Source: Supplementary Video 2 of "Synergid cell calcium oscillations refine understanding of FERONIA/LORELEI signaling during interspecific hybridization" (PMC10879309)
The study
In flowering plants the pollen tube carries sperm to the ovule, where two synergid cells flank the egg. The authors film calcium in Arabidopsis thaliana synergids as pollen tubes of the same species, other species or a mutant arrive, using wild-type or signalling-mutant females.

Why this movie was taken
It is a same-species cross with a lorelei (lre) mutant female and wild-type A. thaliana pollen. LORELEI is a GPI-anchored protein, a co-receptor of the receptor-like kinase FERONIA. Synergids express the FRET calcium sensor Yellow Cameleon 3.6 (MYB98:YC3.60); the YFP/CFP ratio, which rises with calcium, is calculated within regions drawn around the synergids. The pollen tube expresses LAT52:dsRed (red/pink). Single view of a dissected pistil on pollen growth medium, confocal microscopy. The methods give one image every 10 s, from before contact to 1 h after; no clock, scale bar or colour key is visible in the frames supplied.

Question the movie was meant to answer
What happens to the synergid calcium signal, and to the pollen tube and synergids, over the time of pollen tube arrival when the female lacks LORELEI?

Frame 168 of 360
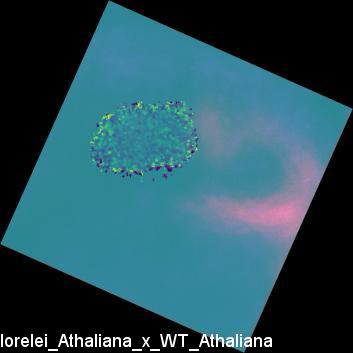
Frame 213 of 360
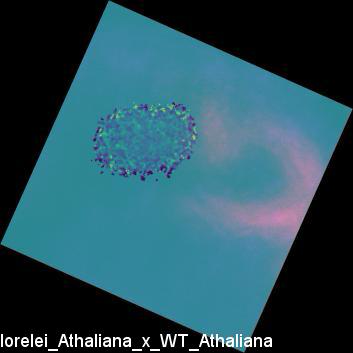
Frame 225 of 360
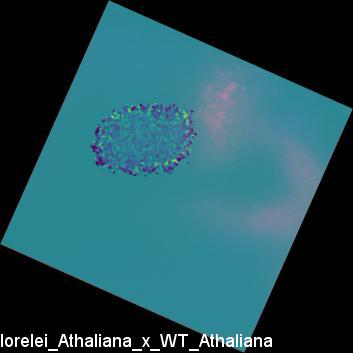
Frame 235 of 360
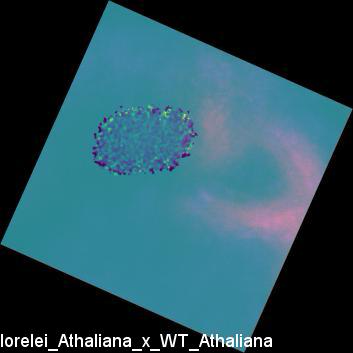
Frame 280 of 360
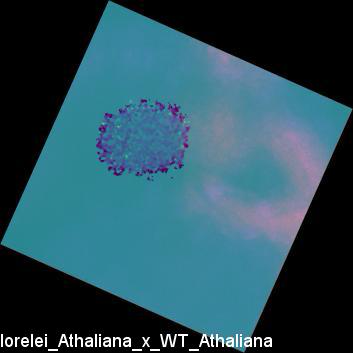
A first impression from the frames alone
Probable tube discharge without a synergid calcium flood or prompt collapse. A grainy dsRed cloud appears beyond the tube's end within a few images (clear at 225, compact at 226) and has almost gone by 235. Over the same images the YC3.60 interior stays flat and the pair keeps its outline. In the companion wild-type cross, discharge coincides with a ratio flood and rapid loss of part of the sensor region. If the cloud is a burst, tube rupture is separable from both synergid responses in this ovule. Either LORELEI is needed for the synergid's response to discharge, or the contents were released outside the synergid; the visible cloud lies outside the measured region.

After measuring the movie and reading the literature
Red flash near mutant ovule, source unknown
In one lorelei-mutant ovule a bright red patch flashed for about a minute beside the egg apparatus without any calcium response in the helper cells, but the visible pollen tube showed no clear lasting loss of red, so the patch is not shown to be that tube bursting and may be another red object.

What cannot be settled comes first: no z-stack, raw channel or labelled sperm is available, this is one event in one lre x wild-type movie, and a search for a second tube shaft found none. The source of the red cloud is therefore inferred.

What is seen: a wild-type pollen tube lies looped beside lorelei-mutant synergids. At frames 223-229, about 37-38 min in at 10 s per image, a grainy red cloud flares outside the micropylar side. The tube seems to fade at the same time, but so do the blue channel and tube-free haze, with the tube pattern kept: each frame is rescaled to its brightest content. After correction the cloud's box rises about fivefold, and its peak is roughly three times the brightest part of the loop.

The synergids do not react. Their colour index deviates by +1.26 against a scatter of 1.25, the micropylar third by -0.07 against 2.8, and the outline shrinks only much later.

Is it discharge of the tracked tube? The cloud holds about 85% as much red as the visible loop, yet the loop shows no matching loss. Measured against tube-free haze, it dips 7-11% just after the cloud; the arm near the synergids then recovers, and the bottom stays about 6% lower at 240-246. That dip goes against my reading, though values before the event varied as much or nearly so. The cloud turns on, off and on again. In the one wild-type movie, the tube's bulb drops by about a third in one frame and thousands of sensor pixels turn yellow. But the wild-type shank stays bright, so a steady loop cannot exclude a hidden burst.

A separate object, perhaps a second tube, is my preferred source at about 0.5. lre ovules often attract extra tubes. Against it, a stem joins the arm to the later red mass, so an out-of-plane part of the same tube is possible. Discharge of the tracked tube is about 0.15.

A screen excluding the sensor region found no comparable cloud in 0 of 5 companion movies: at most 0.40 of tube brightness, against 2.84 here. None of these is a repeat of the same cross.

The paper already reports attenuated calcium and no rupture in lre ovules, and Fig. 2F plots a smoothly declining lorelei trace. What remains new is an unexplained red flash in one ovule. It does not show that tube rupture is separable from the synergid response.

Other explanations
1. Discharge of the tracked tube without a synergid response: about 0.15. For: closeness to the micropyle, sudden onset, grainy look, small arm dip. Against: size of the cloud, arm recovery, on-off-on course. Wild-type control, 1 movie: bulb 190.5 to 132.3 in one frame (282-283), neck 218 to 177 by 284, shank steady, 5,532 yellow pixels at 284. As the wild-type shank does not dim, the steady lre loop cannot exclude discharge; the true tip is not identified.
2. An out-of-plane part of the tracked tube moving into focus: about 0.15. For: the stem to the later mass. Against: the rest of the tube did not move.
3. Drifting debris or grain: about 0.12.
4. Whole-field focus or stage jump: about 0.05; pattern and lateral position are kept, but a small axial shift is not excluded.
5. Pure display artefact making the cloud: about 0.03; global scaling cannot add a local patch. The apparent tube fading is such an artefact.
Processing could hide a small synergid peak: the macro subtracts pollen fluorescence and removes bright outliers. It did not hide the wild-type flood.

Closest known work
PMC10879309 (opened; source, nearest): same movie, attenuated lre calcium and no rupture. Left over: only the unexplained cloud.
PMC11169409 (opened, matching passages): frequent extra tubes at lre ovules; the text gives 31 of 37 and 29 of 35 cases within 45 min for lre and fer. Differs: no synergid calcium, no cloud.
PMC9909283 (opened, matching passages): coiled tubes in lre-4 ovules (n=21), discharge prevented; discharge in wild type. Differs: no calcium sensor.
PMC4412406 (opening of abstract only): overgrowth without rupture in turan and evan.
Ngo 2014 and Denninger 2014: known only through the source paper; not opened.

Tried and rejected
Tube dimming at 225-228 as emptying: rejected, blue and haze dim too. Lateral jump: none. Synergid peak at 223-229: none in the whole interior or the micropylar third. Loop stability as proof against discharge: dropped, since the wild-type shank is stable too. First transient screen: contaminated by sensor pixels, replaced by one excluding the sensor region. Search for a second tube shaft: found none, which counts against my preferred source.

